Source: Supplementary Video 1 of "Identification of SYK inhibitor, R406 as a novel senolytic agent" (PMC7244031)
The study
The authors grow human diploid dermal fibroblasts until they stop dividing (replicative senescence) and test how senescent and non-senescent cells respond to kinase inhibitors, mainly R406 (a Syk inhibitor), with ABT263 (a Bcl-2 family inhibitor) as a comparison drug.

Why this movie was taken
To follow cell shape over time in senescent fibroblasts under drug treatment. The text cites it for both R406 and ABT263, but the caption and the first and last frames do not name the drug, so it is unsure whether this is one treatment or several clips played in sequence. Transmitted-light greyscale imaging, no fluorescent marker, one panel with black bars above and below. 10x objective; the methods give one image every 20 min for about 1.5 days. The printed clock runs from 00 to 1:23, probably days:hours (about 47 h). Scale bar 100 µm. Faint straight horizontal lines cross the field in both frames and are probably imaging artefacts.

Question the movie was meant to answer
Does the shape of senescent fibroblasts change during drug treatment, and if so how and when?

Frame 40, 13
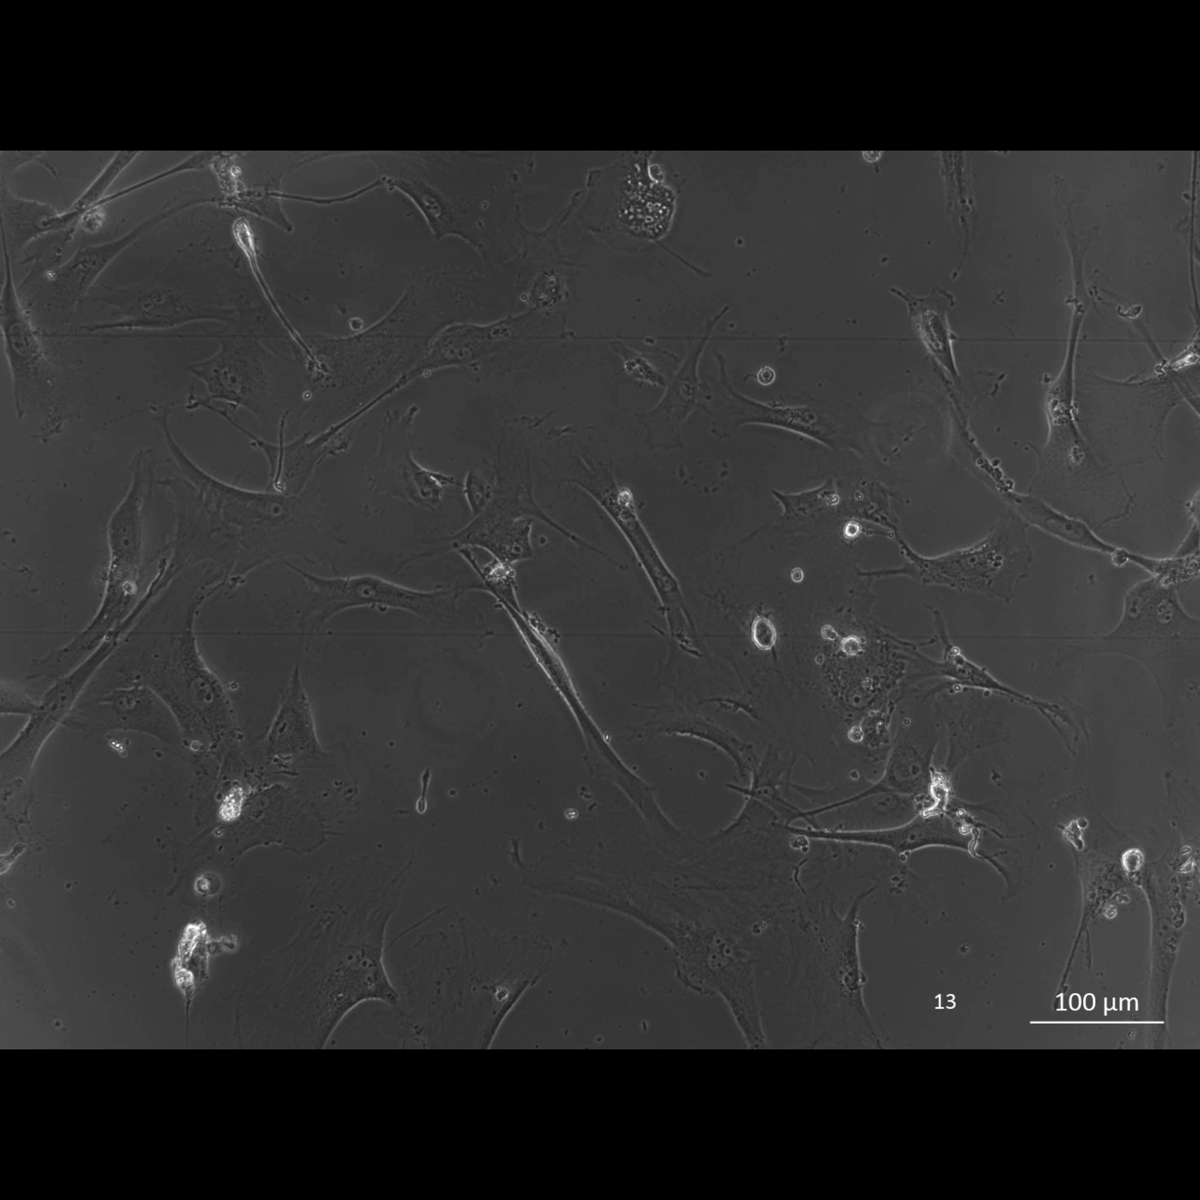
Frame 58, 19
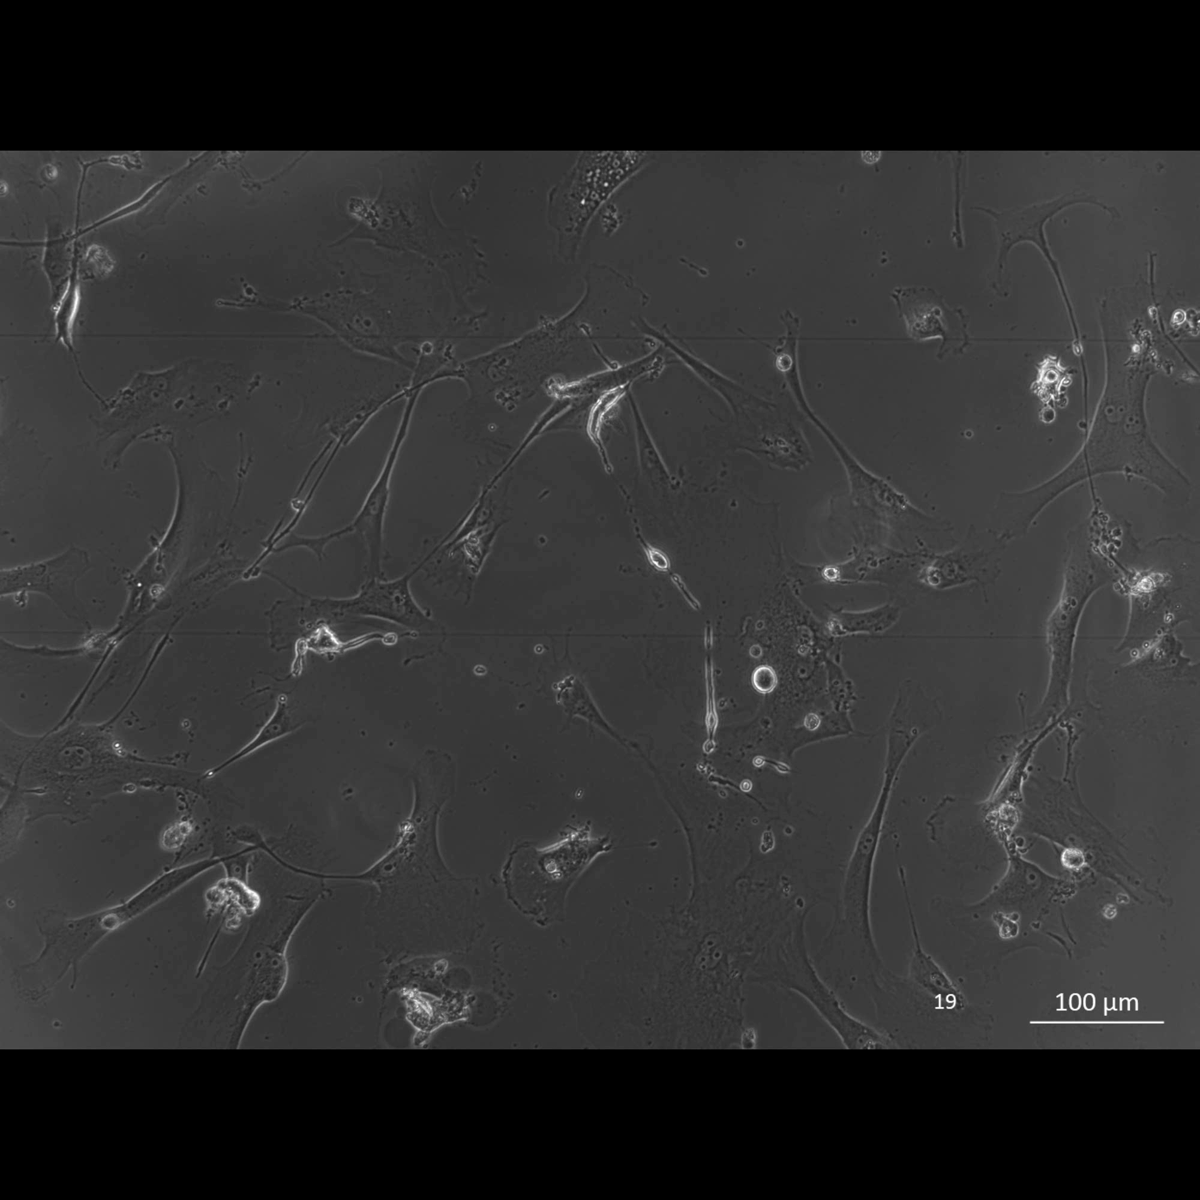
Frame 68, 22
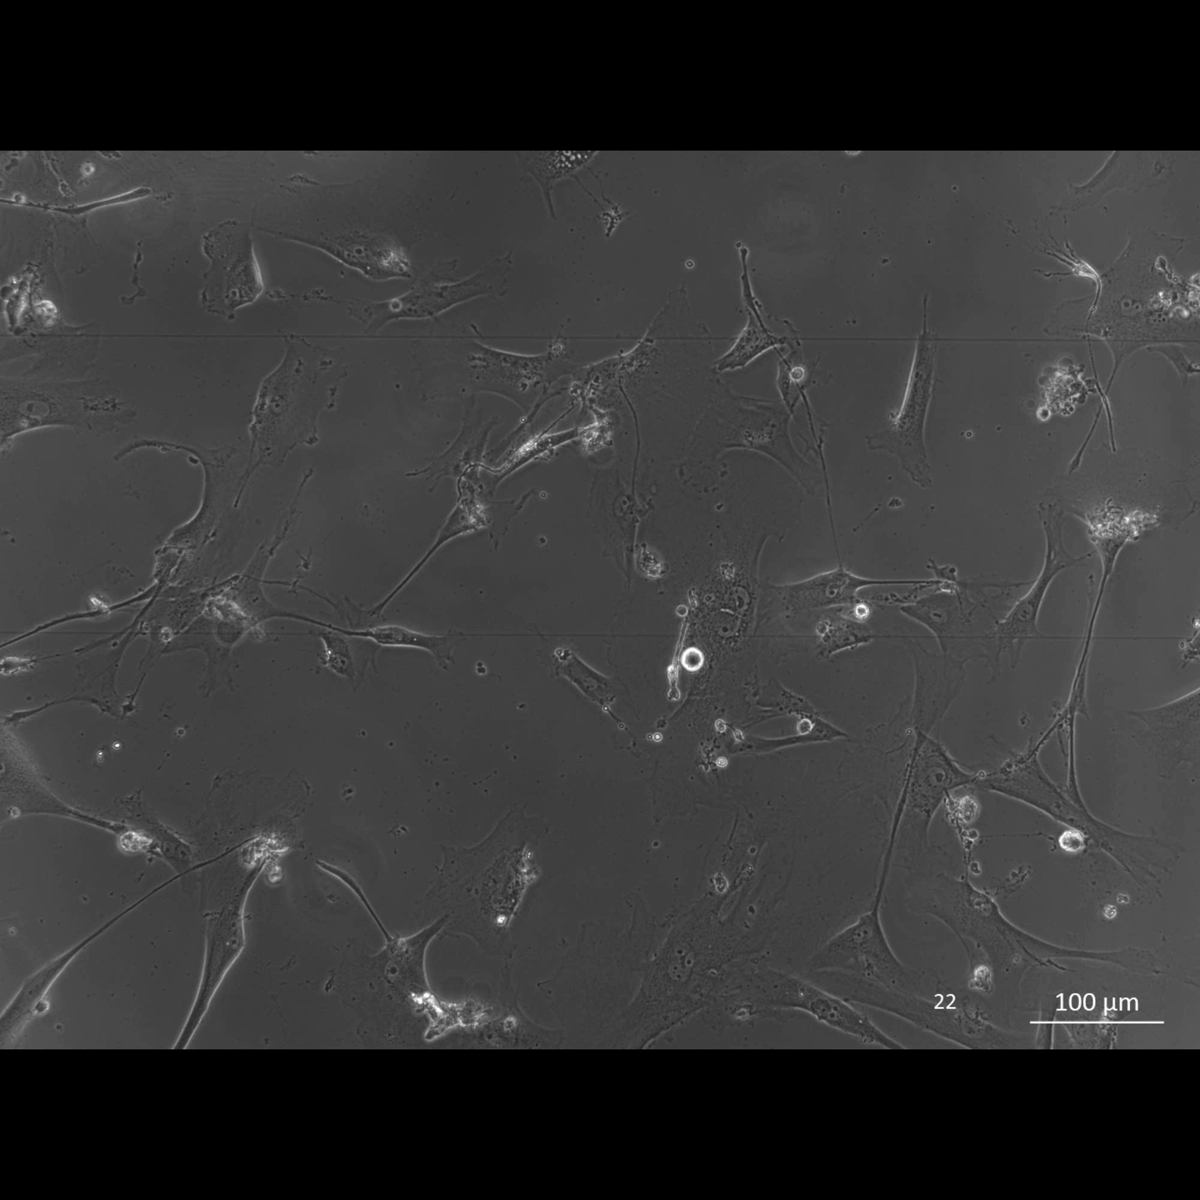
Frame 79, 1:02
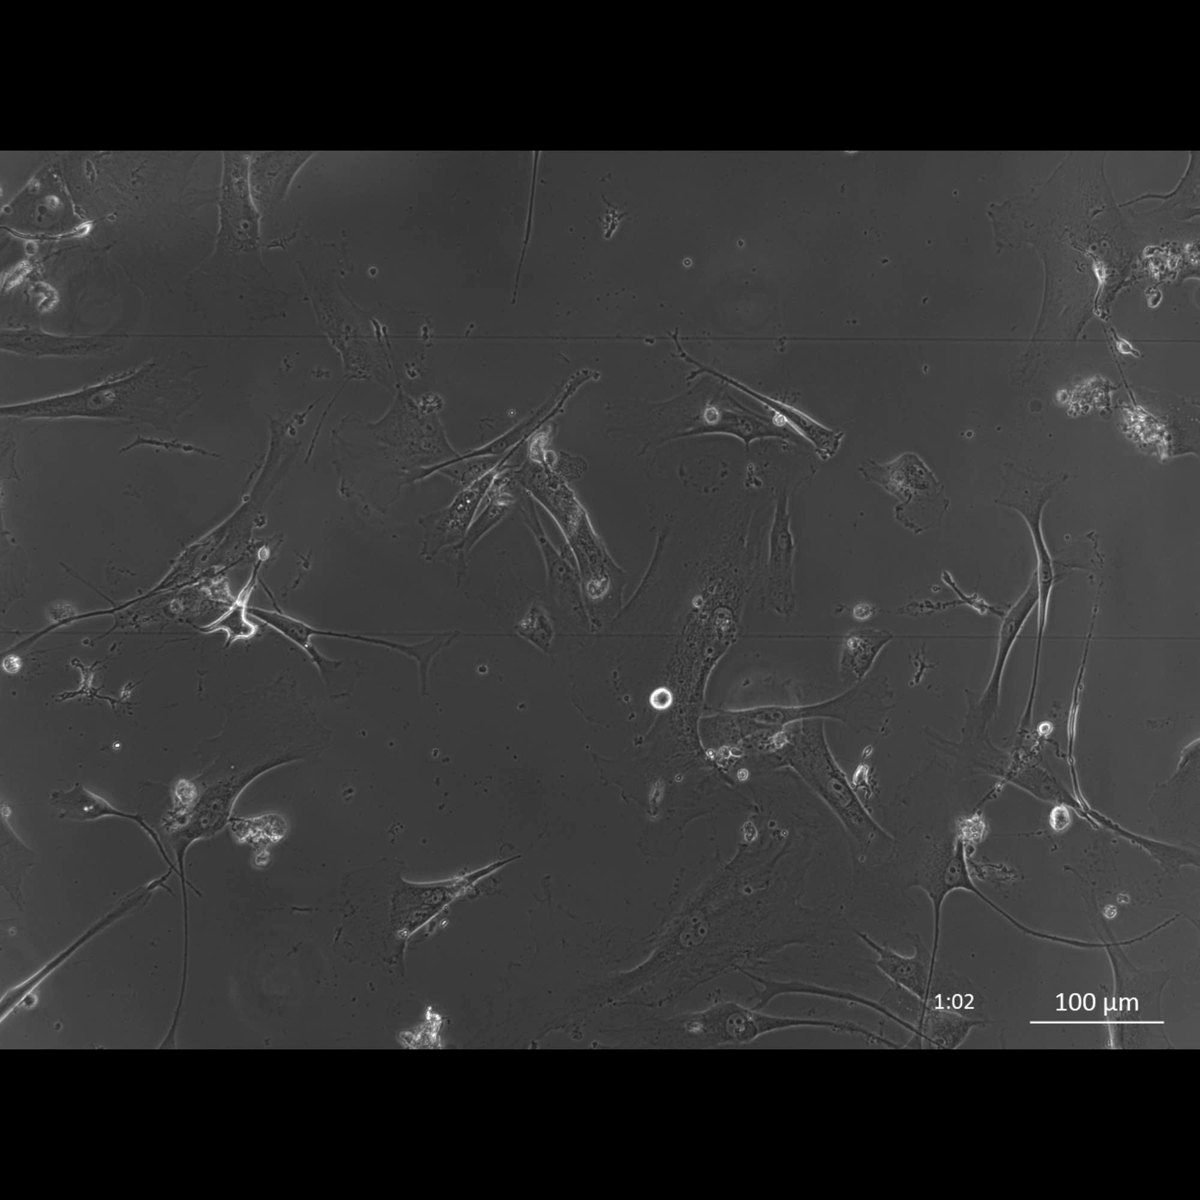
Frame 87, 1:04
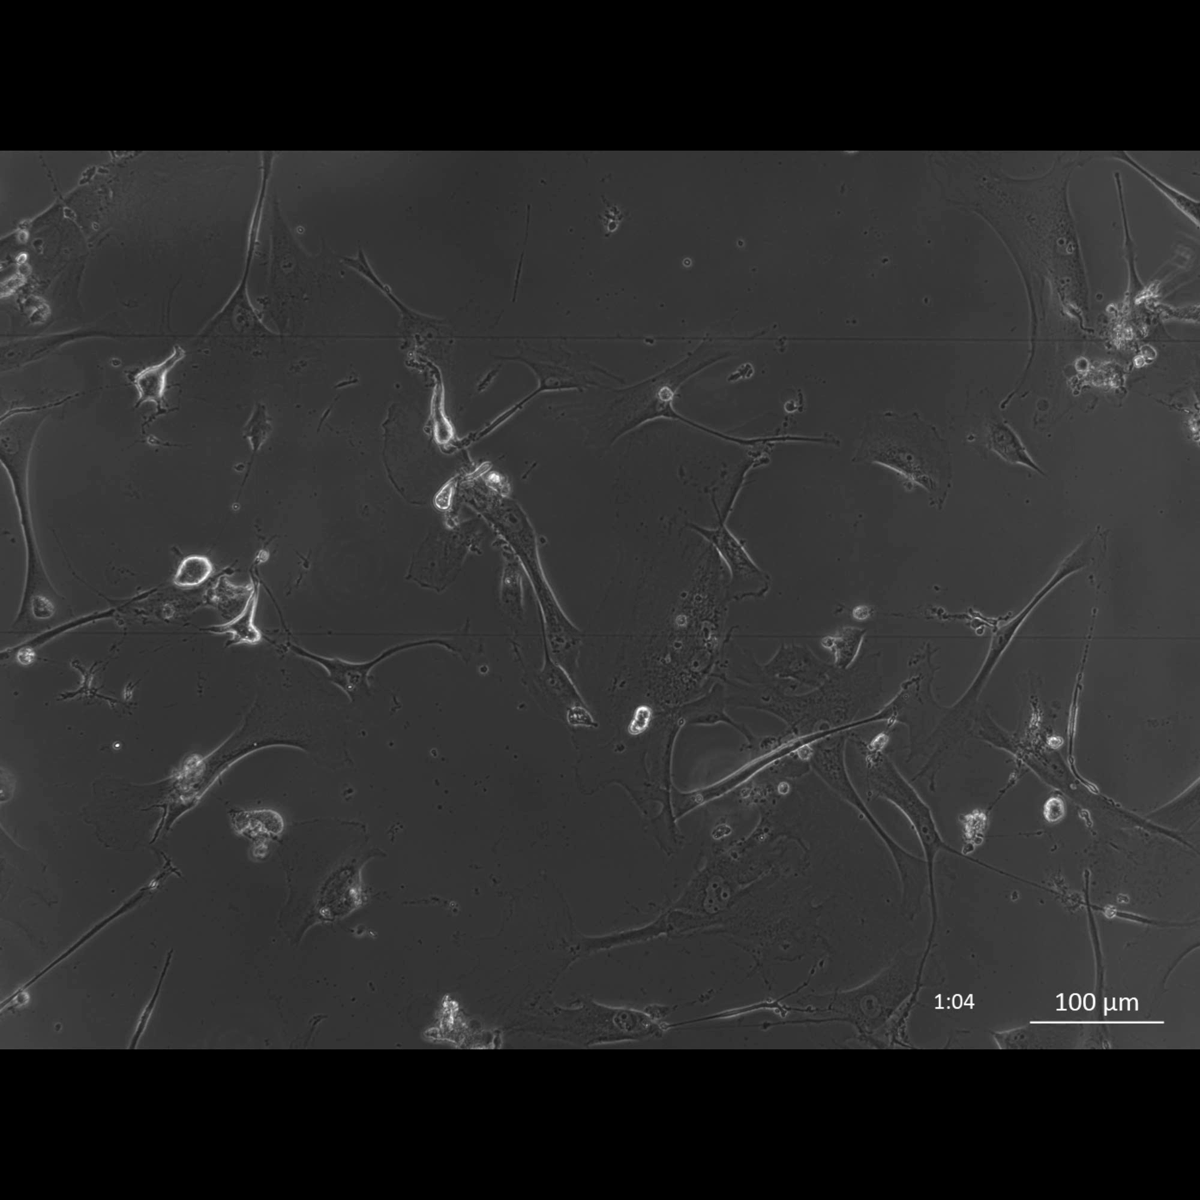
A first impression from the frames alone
Two death-like routes: rounded cells stay smooth and bright far longer than cells that collapse as cables. Frames: the body near the granular cell is round from about 12-13 and still a bright round form past 1:08. The left-cluster cell rounds near 1:04, stays smooth to about 1:12, then turns knobbly but remains bright. Cable or crumpled collapses lyse in about 3-5 h. Inference: rounding and cable contraction may be separate states (mitotic stall or anoikis-like detachment versus contractile death) with different membrane lifetimes. Pooling them would hide a cycling-cell target. The first round body briefly turns bilobed near 1:03-1:04, but no spread daughters follow.

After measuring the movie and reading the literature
Round and cable-shaped dying cells overlap
In a film of drug-treated ageing skin cells, round cells stay bright for about 4 to 25 hours before breaking down, but two of the four that were followed began as cables, so the two shapes are not cleanly separate routes to death.

Untested first: these films carry no membrane, DNA or senescence marker and do not name their drug, so cause and cell-cycle state cannot be settled.

The first reader saw two round cells that stayed bright for many hours while cable-shaped collapses lysed sooner, and proposed separate death routes. The long-lived round bodies are real. Separate routes are not supported, although a difference in average lifetime is not excluded.

The body beside the granular cell forms when a small spread cell pulls in at frames 34-38. It is a sphere of about 18 µm until frame 82, becomes two equal lobes at frame 84, returns to one irregular body and then a ring, and turns into a granular ghost between frames 112 and 113: about 24-26 hours. The left body is smooth from frame 86 to about 106, then knobbly and granular.

Against separate routes: 2 of 4 round bodies were cables first. The left cell is flat at frame 82, a cable at 83 and a ball at 86; another ball carries cable tails as it forms. Times also overlap. Round bodies lasted 3.7, about 10, about 13 and about 25 hours. Of 3 cable collapses, two lost brightness at 4.7 and 5.0 hours, and one left parts bright for 8.7 and 13 hours.

For separate routes: 2 of 4 round bodies, including the longest-lived, did not pass through a cable; 2 of 3 cable collapses were near 5 hours; the round times lean longer. These are few, hand-picked events.

My preferred reading, about 60%, is one retraction process with overlapping end shapes, set by remaining tethers. The tether idea is inference.

The two-lobed stage of the first body is the best hint of a stalled division, since volume is about conserved. Against it, one lobe ruffles within a frame, daughters never spread, and a round aggregate in s003 also becomes bilobed before it dies. Senescence was defined by doubling time above 14 days, and dermal fibroblasts from older donors have slow mitoses and failed cytokinesis (PMC6053425), so a cycling cell is possible.

In s003, 2 of 6 round bodies examined clearly respread and a third probably did; 2 broke down and 1 stayed round. None of 4 respread in the main movie. Rounding alone is therefore not proof of death in s003.

The source text uses the video for shrinkage timing and proposes reduced adhesion. Figure 2 shows one-day stills and cytometry. Supplementary Figure 4F was read as a caption only and could not be opened within the call budget.

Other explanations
1. Two death routes with different membrane lifetimes (first reader): 20%. For: body 1 at 24-26 h; 2 of 3 cable collapses near 5 h. Against: 2 of 4 round bodies were cables; one round body lasted only 3.7 h; one cable collapse lasted 8.7-13 h.
2. Body 1 alone is a stalled mitosis with failed cytokinesis, then death: about 25%, 1 candidate of 4 round bodies, and compatible with the main explanation for the others. For: about 14 h as a steady sphere, then two equal lobes with conserved volume; some cycling is possible, as senescence was defined by doubling time above 14 days. Against: rough-edged onset, no visible plate, one lobe ruffles at once, no spread daughters; bilobing before death is also seen in a round aggregate in s003. Untested: DNA marker.
3. Body 1 is apoptotic rounding and blebbing with late lysis: about 55%. Untested: annexin V/PI on this cell.
4. Living, detached cell: 0 of 4 round bodies in this movie respread; seen in s003 only.
5. Artefact (focus, repeated frames, swapped identity): under 5% for body 1 at f40-82, where it is isolated; identity is less secure at f102-107, where rings touch.

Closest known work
Opened: PMC7244031 (source): same movies; reports shrinkage, apoptosis and lower FAK phosphorylation, but no single-cell fates in the passages read.
Opened: PMC6053425, the nearest other paper: phase-contrast movies of dermal fibroblasts; older donors' cells stay longer in mitosis and fail cytokinesis more often. Same cell type and readout; differs in donor age rather than replicative senescence and no senolytic drug. It bears only on body 1.
Not opened, abstract only: PMC4562906 (mitotic arrest and slippage in oncogene-induced senescence); PMC9047449 (label-free single-cell death dynamics); PMC10329692 (neuronal-line cells recover from profound blebbing); PMC9520339 (Bcl-xL and outcome of mitotic arrest).
What is left as new: only the descriptive timings and shape conversions here, and respreading of a few round cells in s003.

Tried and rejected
Duplicate-frame artefact: none. Automated ring tracks as lifetimes: rejected, links broke when bodies moved or changed shape (body 1 became f41-69, f76-83, f89-101), so lifetimes were read by eye. The first detector run gave no output; an import failed. Centre-remnant box: rejected, as body 1 moved into it. Crumpled cable near the left cluster, f64-68: greyed quickly, but its start was not seen, so not scored. Bright body at right, from before f40 to f120: textured throughout, start unseen, not scored. s003 ball already round at f2, granular by f42: consistent with a long bright time, origin unseen. PI, DNA and senescence markers: cannot be run on these films. My earlier wording that rounded cells 'often' start as cables was too wide and is withdrawn (2 of 4).

